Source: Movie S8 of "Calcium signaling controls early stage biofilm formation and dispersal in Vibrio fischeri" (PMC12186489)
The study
The authors adapt a time-lapse microscopy assay to follow the bacterium Vibrio fischeri on glass, and test how genes and medium conditions affect its biofilms.

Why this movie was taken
It tests CasA, an enzyme known from earlier work to make the signalling molecule c-di-GMP in response to calcium. Label-free differential interference contrast (DIC), 40x air objective, no fluorescent marker. Diluted bacteria sat on borosilicate glass for 1 h, were washed and given fresh tTBS medium with calcium chloride at 25°C; imaging began 45 min later, one frame per 5 min for 10 h. Seven labelled panels; the eighth, bottom right, is empty. Top row, 10 mM calcium: ES114 (wild type); ΔcasA (gene deleted); ΔcasA IG casA (deletion plus casA under a non-native promoter); ΔcasA IG casA G410A (same, but with CasA unable to make c-di-GMP). Bottom row: IG casA (wild type plus the added casA cassette, a CasA overexpression strain) in 10, 20 and 40 mM calcium. No clock or scale bar is visible in the frames supplied; the matching figure's images are 46 µm wide, probably the same here.

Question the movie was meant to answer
How do the bacteria on the glass behave over time, and does this differ with casA genotype or calcium concentration?

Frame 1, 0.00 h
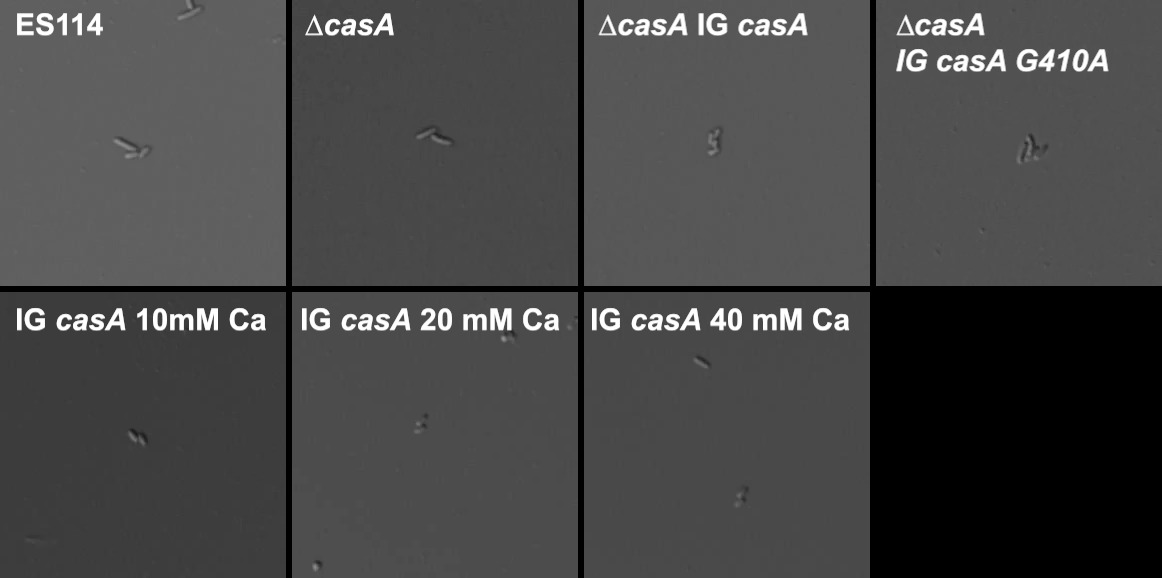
Each panel starts with a few *V. fischeri* cells that stayed on the glass through the wash, and these are the likely founders of any microcolony. The species is a flagellated marine rod that colonises the Hawaiian bobtail squid, and it can either swim or settle into a biofilm. From earlier work, CasA makes c-di-GMP in response to calcium, which lowers motility and favours cellulose production; in many bacteria this messenger also keeps adhesins on the surface.

The panels test whether CasA changes how daughters stay, pack or leave after division. The deletion removes the enzyme, the complemented strain restores it, G410A separates c-di-GMP synthesis from the mere presence of the protein, and the overexpression strain tests rising calcium dose.

For now no panel holds a biofilm. Wild type, ΔcasA and G410A show a few rods, roughly 2–4 µm long if the assumed scale holds, touching end to end or side by side. The cells with active added *casA* look shorter and sit in tight pairs or tiny clumps, as in the 20 mM close-up. They could be recent daughters or partly upright cells, and focus could add to this. After 45 min in calcium, CasA may already be acting, but with so few cells genotype effects cannot yet be judged.

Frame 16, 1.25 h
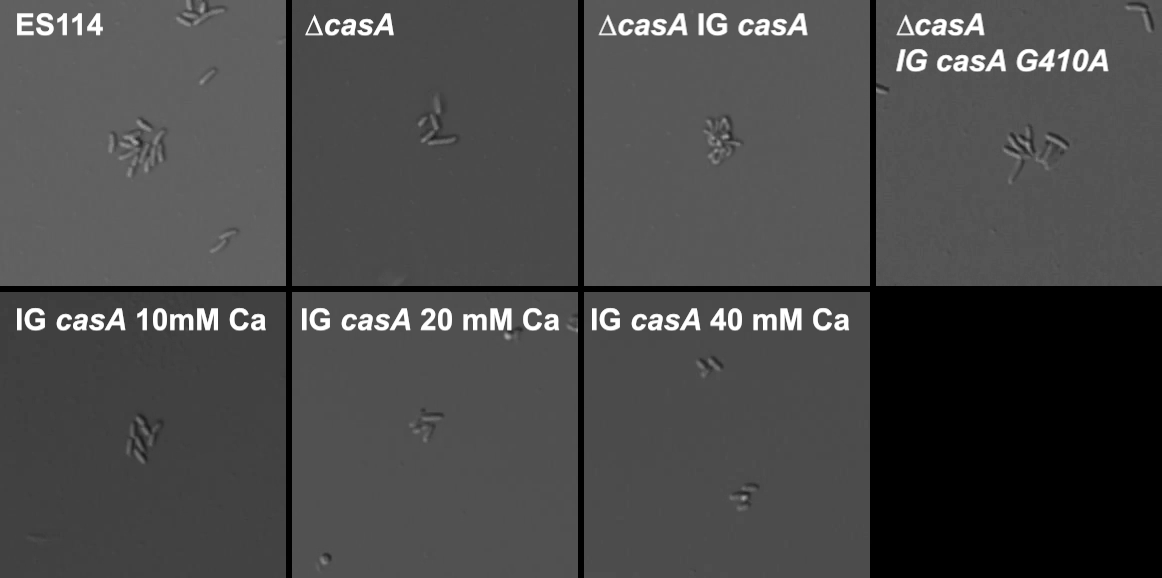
The founders are dividing, and many daughters stay beside their parents, so microcolonies are starting in most panels. Wild type goes from about three clustered cells to a dozen or so in a fan, and overexpressing cells in 10 mM calcium from two to about seven or eight. That fits roughly two doublings in 75 min. Daughters slide alongside one another rather than forming chains, probably because cell-to-cell or pole adhesion resists end-to-end pushing.

ΔcasA gains only about two cells. Its long rods divide and pivot, and at 1.25 h one short rod stands blurred at the rim of the group, apparently tilting up off the glass, which points to loose attachment; slow division could still contribute. G410A builds an open fan, so early clustering does not obviously require CasA's c-di-GMP synthesis. The complemented strain makes the tightest cluster, with rounded profiles suggesting some upright cells. Isolated rods also appear on the glass in wild type and G410A, probably settling swimmers.

The 20 and 40 mM colonies start from one or two cells each, much as at 10 mM, yet by 1.25 h cover only about half as much glass. Slower growth or more tilting and stacking in higher calcium could explain this. One 20 mM cell lengthens into an ordinary rod while its neighbours stay short.

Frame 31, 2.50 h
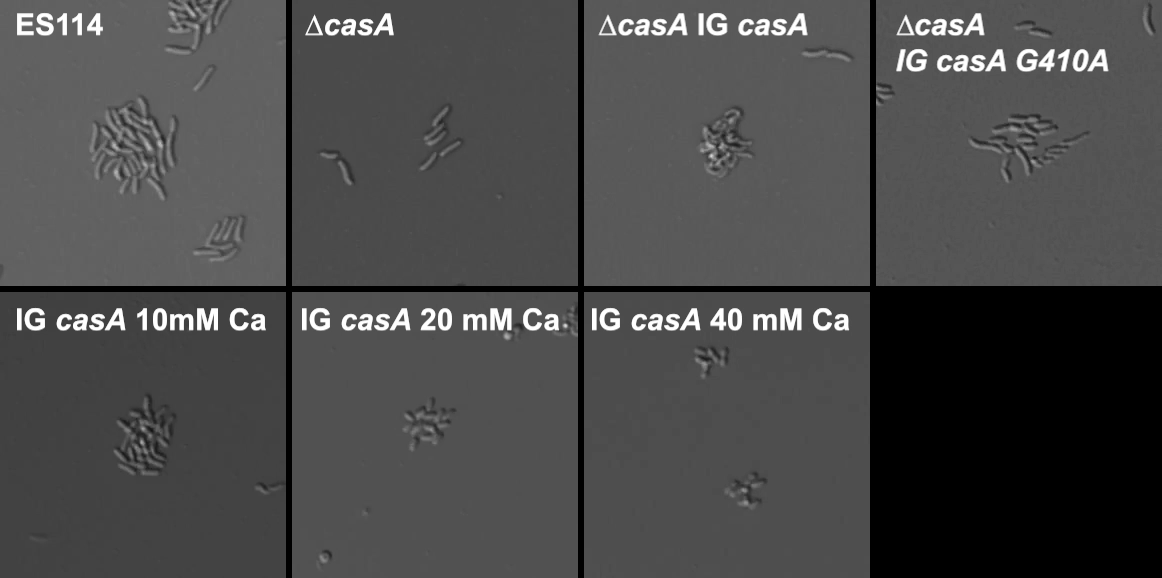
Wild-type daughters are still dividing and mostly staying, building a flat, side-by-side sheet that has roughly tripled to 35–40 cells, while a nearby pair has become its own group of six or seven.

ΔcasA now looks more like a retention failure than a growth failure. The rod that had tilted up at the rim is gone five minutes later, and the group falls to three rods, then regains only a few, although a newly arrived bent rod becomes a linked pair, apparently dividing. Another arrival appears blurred and is gone within 10 min. Daughters are probably detaching, perhaps swimming off, though where they go is not seen.

G410A spreads as a loose, ragged sheet, adding fewer cells than wild type. Complemented cells instead overlap in a compact clump whose footprint only doubles, to about 70 µm², while the wild-type sheet reaches nearly 180 µm². Overlap at this density is consistent with c-di-GMP strengthening cell-to-cell adhesion and pushing some growth upward.

Overexpressing clusters enlarge most in 10 mM calcium, to roughly 95 µm² against 50 and 30 µm² at 20 and 40 mM. Cells at the higher doses look mostly short, so slower growth, tilting or stacking could explain the smaller footprint.

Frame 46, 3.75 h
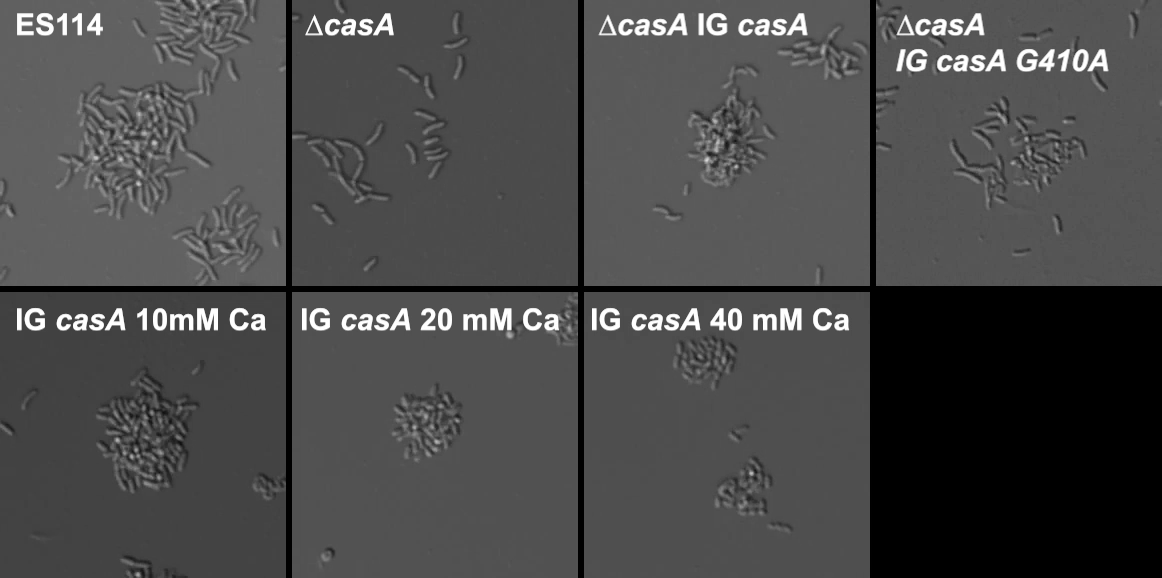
Cells with added, active CasA are turning division into dense, cohesive colonies, wild-type cells keep their daughters in a looser sheet, and ΔcasA cells divide but spread out. The central ΔcasA group reaches roughly eight to ten rods, then opens into separated cells. The linked pair nearby becomes an open, branching group of about ten, and single rods settle around it. This further supports a retention failure rather than a growth failure.

G410A cells lose contact too: their sheet opens in the middle by 3.17 h, partly refills, then splits into a packed patch and a loose fringe. CasA protein without c-di-GMP synthesis therefore does not appear to hold daughters together reliably.

The wild-type sheet more than doubles in area, with bright central spots suggesting the first tilted or stacked cells. Complemented cells pile up more densely as their clump widens, also about twofold.

Overexpressing cells form rounded, tightly packed colonies at every dose. Their footprints now grow by a similar factor, a little over twofold at 10 and 20 mM and two- to threefold in the two 40 mM clusters, so slow growth alone poorly explains the compactness at high calcium; stronger adhesion or upright packing is more likely.

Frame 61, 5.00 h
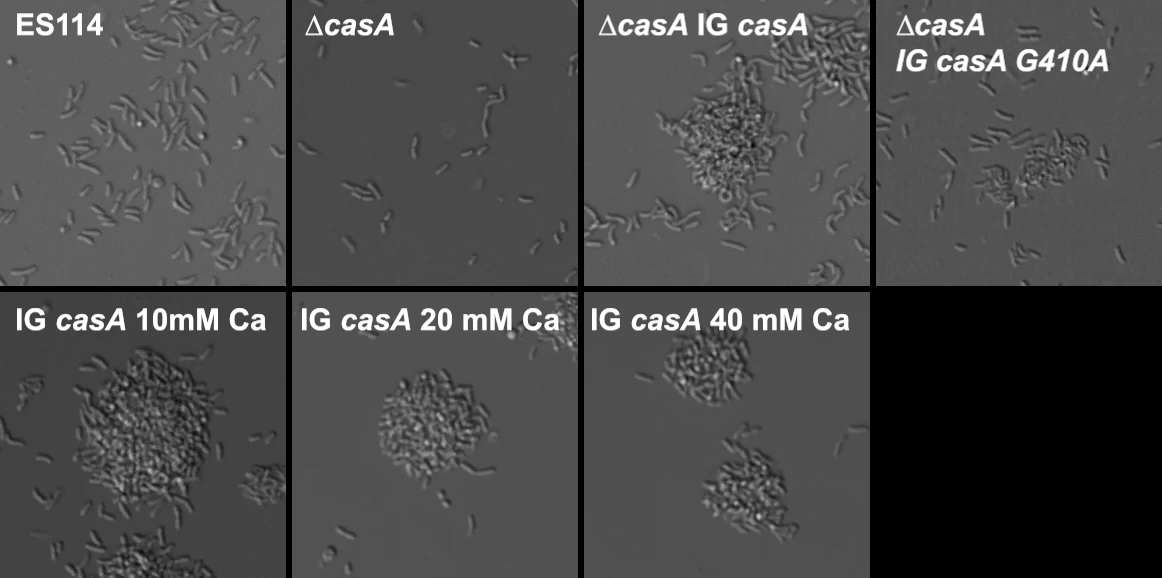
Wild-type *V. fischeri* stop accumulating and disperse abruptly. Their sheets loosen from about 4.33 h while still widening to cover about half the glass near 4.67 h. Then, in the single 5 min step from 4.92 to 5.00 h, about two-fifths of that cover is lost, leaving scattered rods with bare glass between them. Neighbouring groups thin together, suggesting a shared cue such as nutrient or oxygen decline. In *V. fischeri*, low c-di-GMP lets the protease LapG cut the adhesin LapV from the surface (PMC12369385), but in this study's movie of cells lacking LapG the colony still breaks up, so another release route probably dominates.

ΔcasA cells leave sooner, in one step between 4.25 and 4.33 h, and G410A loses part of its loose fringe between 4.50 and 4.67 h. G410A nevertheless keeps a packed core through 5.00 h, so some cohesion probably needs no CasA-made c-di-GMP.

Complemented and overexpressing cells keep their daughters through the wild-type loss. Their colonies grow about two- to threefold in footprint, shedding or gaining only a few edge rods. Native *casA* therefore appears to delay release, while added *casA* prevents it so far.

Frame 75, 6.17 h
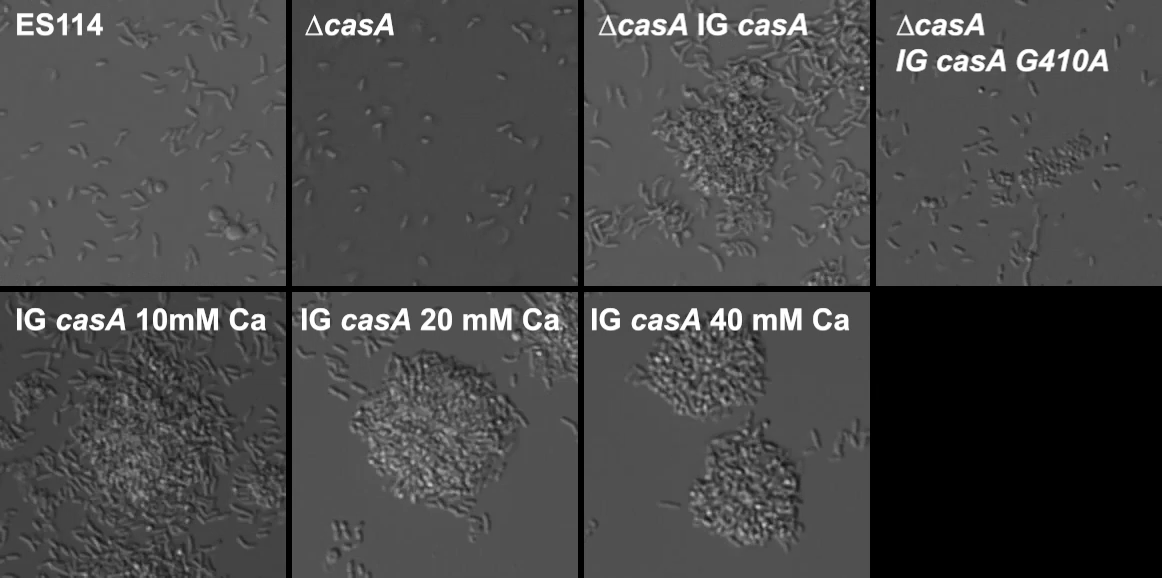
The *casA* strains are now separating by how well they hold together. Wild-type cells keep leaving: the remaining small groups break into scattered, short single rods, so the glass now looks much like ΔcasA. There, rods come and go between frames without building a colony, suggesting brief, reversible attachment. Isolated rods in both strains shorten from about 2.5 to under 2 µm, which fits division outpacing elongation as nutrients or oxygen fall, though this is a guess. A cluster of round bodies also appears among the wild-type cells from about 5.8 h, probably dying or wall-weakened cells.

G410A's packed core thins to a narrow strip, so its c-di-GMP-independent cohesion was only temporary.

Complemented cells enlarge their dense clump by about half before growth slows near 6 h, while loose rods and a looser neighbouring group gather beside it. In 10 mM calcium, overexpressing cells spread outward from about 5.4 h, blurring their colony's edge into its neighbours. In 20 and 40 mM, colonies roughly double in area yet stay compact with defined edges. More calcium may strengthen cohesion through CasA, but the 10 mM colony, though also founded by two cells, had grown larger and gained more neighbours, so dose is not isolated.

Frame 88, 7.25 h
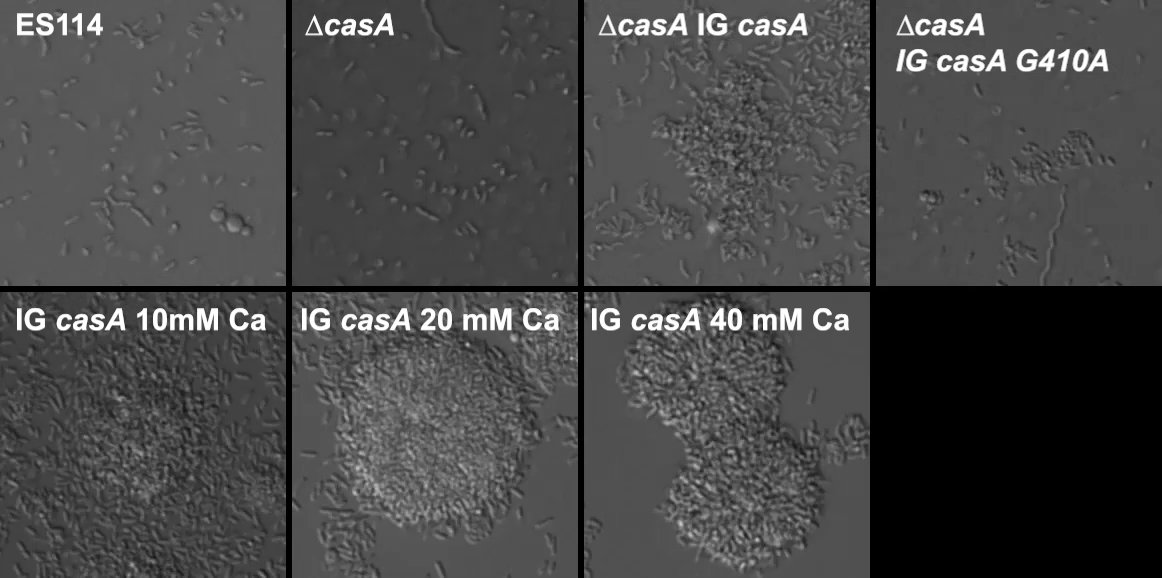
In 20 and 40 mM calcium, overexpressing cells keep converting division into cohesive biomass, while at 10 mM a loose carpet builds around the colony. The two 40 mM colonies come within a cell length, first touch through a rod or two near 6.33 h, and join along a broad, widening neck by 6.67 h. This looks like growth closing the gap, since few loose cells bridge it. The 20 mM colony gains roughly a third to a half of its area, and its interior becomes a fine mosaic of small profiles, suggesting shorter or upright cells; loose rods begin to gather at its edge just before 7.25 h.

At 10 mM, cells now cover most of the glass, but a dense centre persists inside the carpet, so only the outer cells have clearly lost cohesion, and crowding could add to the blurred edge. Complemented cells keep their clump without clear expansion, so growth there is probably offset by loss or is slowing.

Wild type thins further to sparse, short rods, and G410A's strip breaks into small clumps. ΔcasA rods still come and go. Long filaments in ΔcasA and G410A suggest that a few cells elongate without separating, perhaps under stress. In the complemented panel a thin strand also links the clump to a small neighbouring group from 6.42 h, then is no longer clear by 6.83 h.

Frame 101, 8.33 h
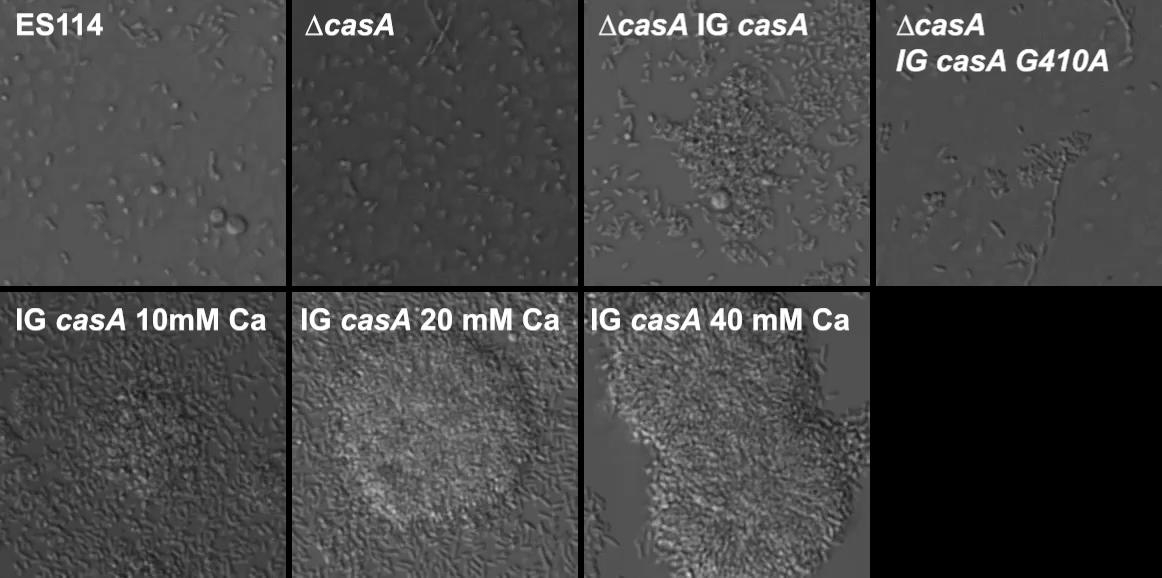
The overexpression colonies now part by calcium dose. At 20 mM, the dense mound stops widening while loose rods fill the bare glass around it, mostly between 7.2 and 8.2 h, and its edge blurs. This resembles the spreading at 10 mM, but nearly two hours later. The rods could be daughters escaping the mound, arrivals from neighbouring groups, or both. In this study's movie of wild type at 20 mM, the whole colony breaks up between about 7.3 and 7.8 h, so added *casA* may change how many cells stay more than when release begins.

At 40 mM, cells still hold together as they multiply: the neck more than doubles in width, the two colonies become one sheet, and the adjoining glass stays mostly bare. Higher calcium probably keeps CasA making more c-di-GMP, delaying release, though these colonies also grew more slowly at first.

The 10 mM carpet barely changes. Complemented cells hold their clump without expanding, so persistence does not require continued net growth; a large round body appears at its rim by about 7.8 h. G410A loses more of its strip, while wild type and ΔcasA remain scattered short rods. Flexible filaments shift or vanish between frames in ΔcasA and G410A, so they are weakly anchored.

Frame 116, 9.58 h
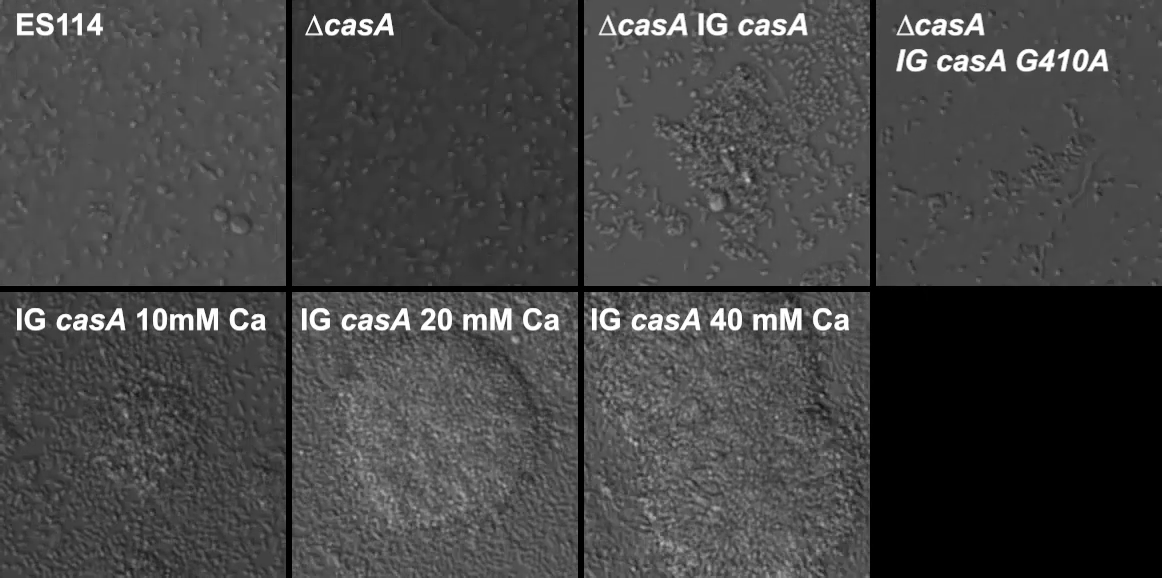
At 40 mM calcium, the overexpressing cells now spread as well, so high calcium delays the loss of a sharp colony boundary rather than preventing it. The edge frays by 8.50 h, rods enter the bare glass by 8.75 h, and they nearly fill it by 9.00–9.17 h. That half hour is probably too short for division alone, so cells are likely sliding out, arriving from nearby groups, or both.

Spreading begins near 5.4, 7.2 and 8.5 h at 10, 20 and 40 mM. This order fits calcium prolonging CasA's c-di-GMP supply, and wild-type colonies in this study's calcium series also last longer at higher doses. Slower early colony growth at high calcium remains a confounder.

Release is partial. The dense 40 mM mass remains, the 20 mM mound keeps its outline inside a carpet of short rods, and the 10 mM centre persists. Complemented cells also keep their clump. Wild-type and ΔcasA glass gains short rods again, by roughly half, but most shift or vanish within 5 min, so a growing suspended population is probably touching down without settling. G410A retains only a loose remnant, showing that lasting cohesion tracks added, catalytically active CasA.

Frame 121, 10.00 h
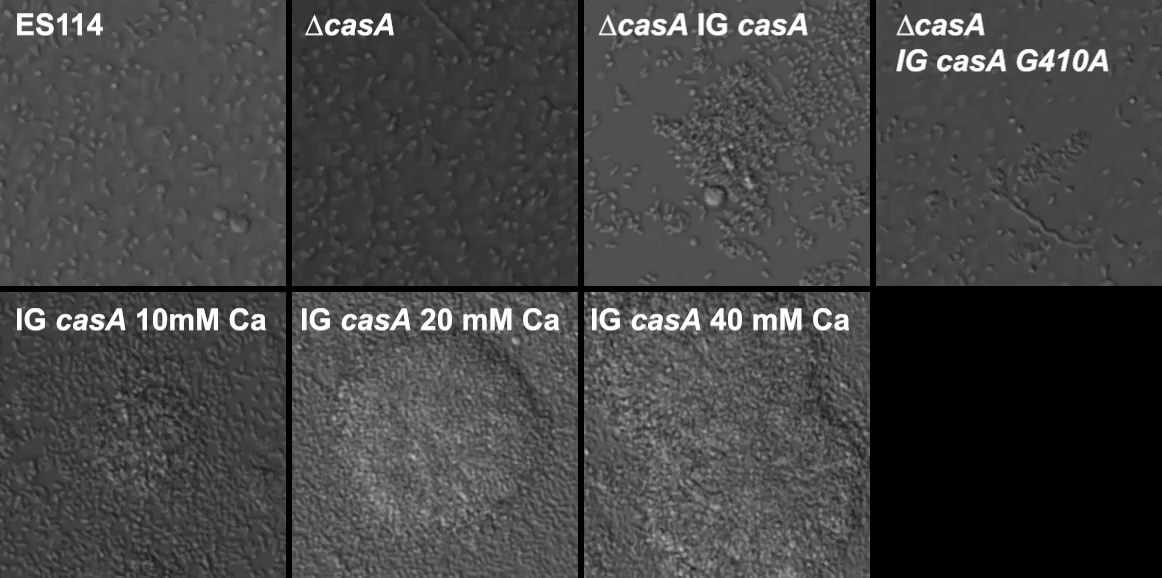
By 10 h the colonies have settled, and the main remaining activity is the exchange of loosely attached cells on open glass. Complemented cells keep their dense clump, and the loose rods around it show no clear net change over these 25 min, so packed neighbours and nearby attached cells are both being retained. At 10 mM calcium, the carpet of overexpressing cells around the lasting centre stays closed, with no widening of its few gaps. The 20 mM mound and 40 mM mass do not clearly change either, so their earlier spreading has not become wholesale dispersal.

G410A retains a small remnant, beside which a long filament swings and ends lying across the glass, so it is tethered at most loosely. Wild type and ΔcasA still exchange short rods, now dense over the glass but without forming colonies; the shortest profiles are only about 1 µm, so some may be tilted cells touching by one end.

Overall, native *casA* delays release, whereas added, catalytically active CasA preserves a cohesive core to the end. The adhesive is not visible here. Wild-type-background cells lacking cellulose, SYP and LapV still aggregate early in this study's other movie, so an unidentified adhesin may contribute, although none of those factors was tested with added *casA*.

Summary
*V. fischeri* founders divide on the glass, and a colony forms only while daughters adhere faster than they leave. From earlier work, CasA makes c-di-GMP in response to calcium, which favours biofilm over swimming (PMC8576532). Neither messenger nor matrix is visible here.

Wild-type daughters build flat sheets by 2.50 h that cover about half the glass near 4.67 h, then abruptly thin within 5 min (4.92 to 5.00 h). ΔcasA cells divide but retain few daughters, and most leave at 4.25–4.33 h. G410A cells form a loose sheet that sheds fringe at 4.50–4.67 h, and its packed core shrinks to a remnant after about 6 h. Complemented cells build a dense clump that grows until about 6 h and lasts to 10 h.

Overexpressing cells form dense colonies at every calcium level. Loose cells spread around them from about 5.4 h (10 mM), 7.2 h (20 mM) and 8.5 h (40 mM), while dense centres persist. Late on, short rods become roughly half again to twice as numerous on wild-type and ΔcasA glass (8.33 to 10.00 h), exchanging between frames without forming colonies.

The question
Partly answered. The genotype difference is clear within these fields: native *casA* supports a colony that later disperses, deletion leaves little colony, and added, catalytically active *casA* preserves a cohesive core. G410A indicates that c-di-GMP synthesis, not merely CasA protein, is needed for lasting cohesion; tagged G410A protein was shown to be produced in earlier work (PMC8576532), though its level here is unknown. The 2.50, 6.17 and 10.00 h frames show this.

The calcium effect is supported but not isolated. Higher doses keep sharper edges for longer (6.17 and 8.33 h), and in this study's calcium series wild-type colonies break up near 5.4 h at 10 mM and 7.5 h at 20 mM, while 40 mM colonies only begin to fray after about 9.3 h. Release therefore begins at roughly similar times with and without added *casA*, which suggests, across separate movies, that added *casA* mainly changes how many cells stay afterwards. Founder numbers per colony are similar, but colonies in higher calcium cover less glass early on, each condition has one field, and no *casA*-deleted cells were shown at 20 or 40 mM. The release mechanism is open: cells lacking LapG still disperse in a companion movie.

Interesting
1. Round bodies sit among wild-type cells, one from about 5.0 h and a cluster from 5.8 h. Others appear in a small G410A group from about 5.7 h and a large one at the complemented clump by 7.8 h, persisting to 10.00 h. They could be wall-deficient or dying cells, or vesicles. Low confidence; membrane, DNA and viability dyes would distinguish these.

2. Long filaments appear in ΔcasA and G410A, and some shift or vanish. Blocked division or chaining under stress could explain them. Similar filaments occur late in strains with native *casA* in this study's other movies, so a link to missing CasA is not supported. Membrane and FtsZ labelling, with counts across many fields, would show how they arise.

3. At 20 and 40 mM, overexpressing cells look short at 2.50 h, and spreading cells later surround lasting cores. Cells may stand upright early, and the core and carpet may differ in c-di-GMP or matrix. Moderate confidence in two organisations, low in their cause. Confocal imaging, a c-di-GMP reporter, matrix staining and mixed differently labelled founders would test orientation, state and whether the carpet comes from the core or from arrivals.

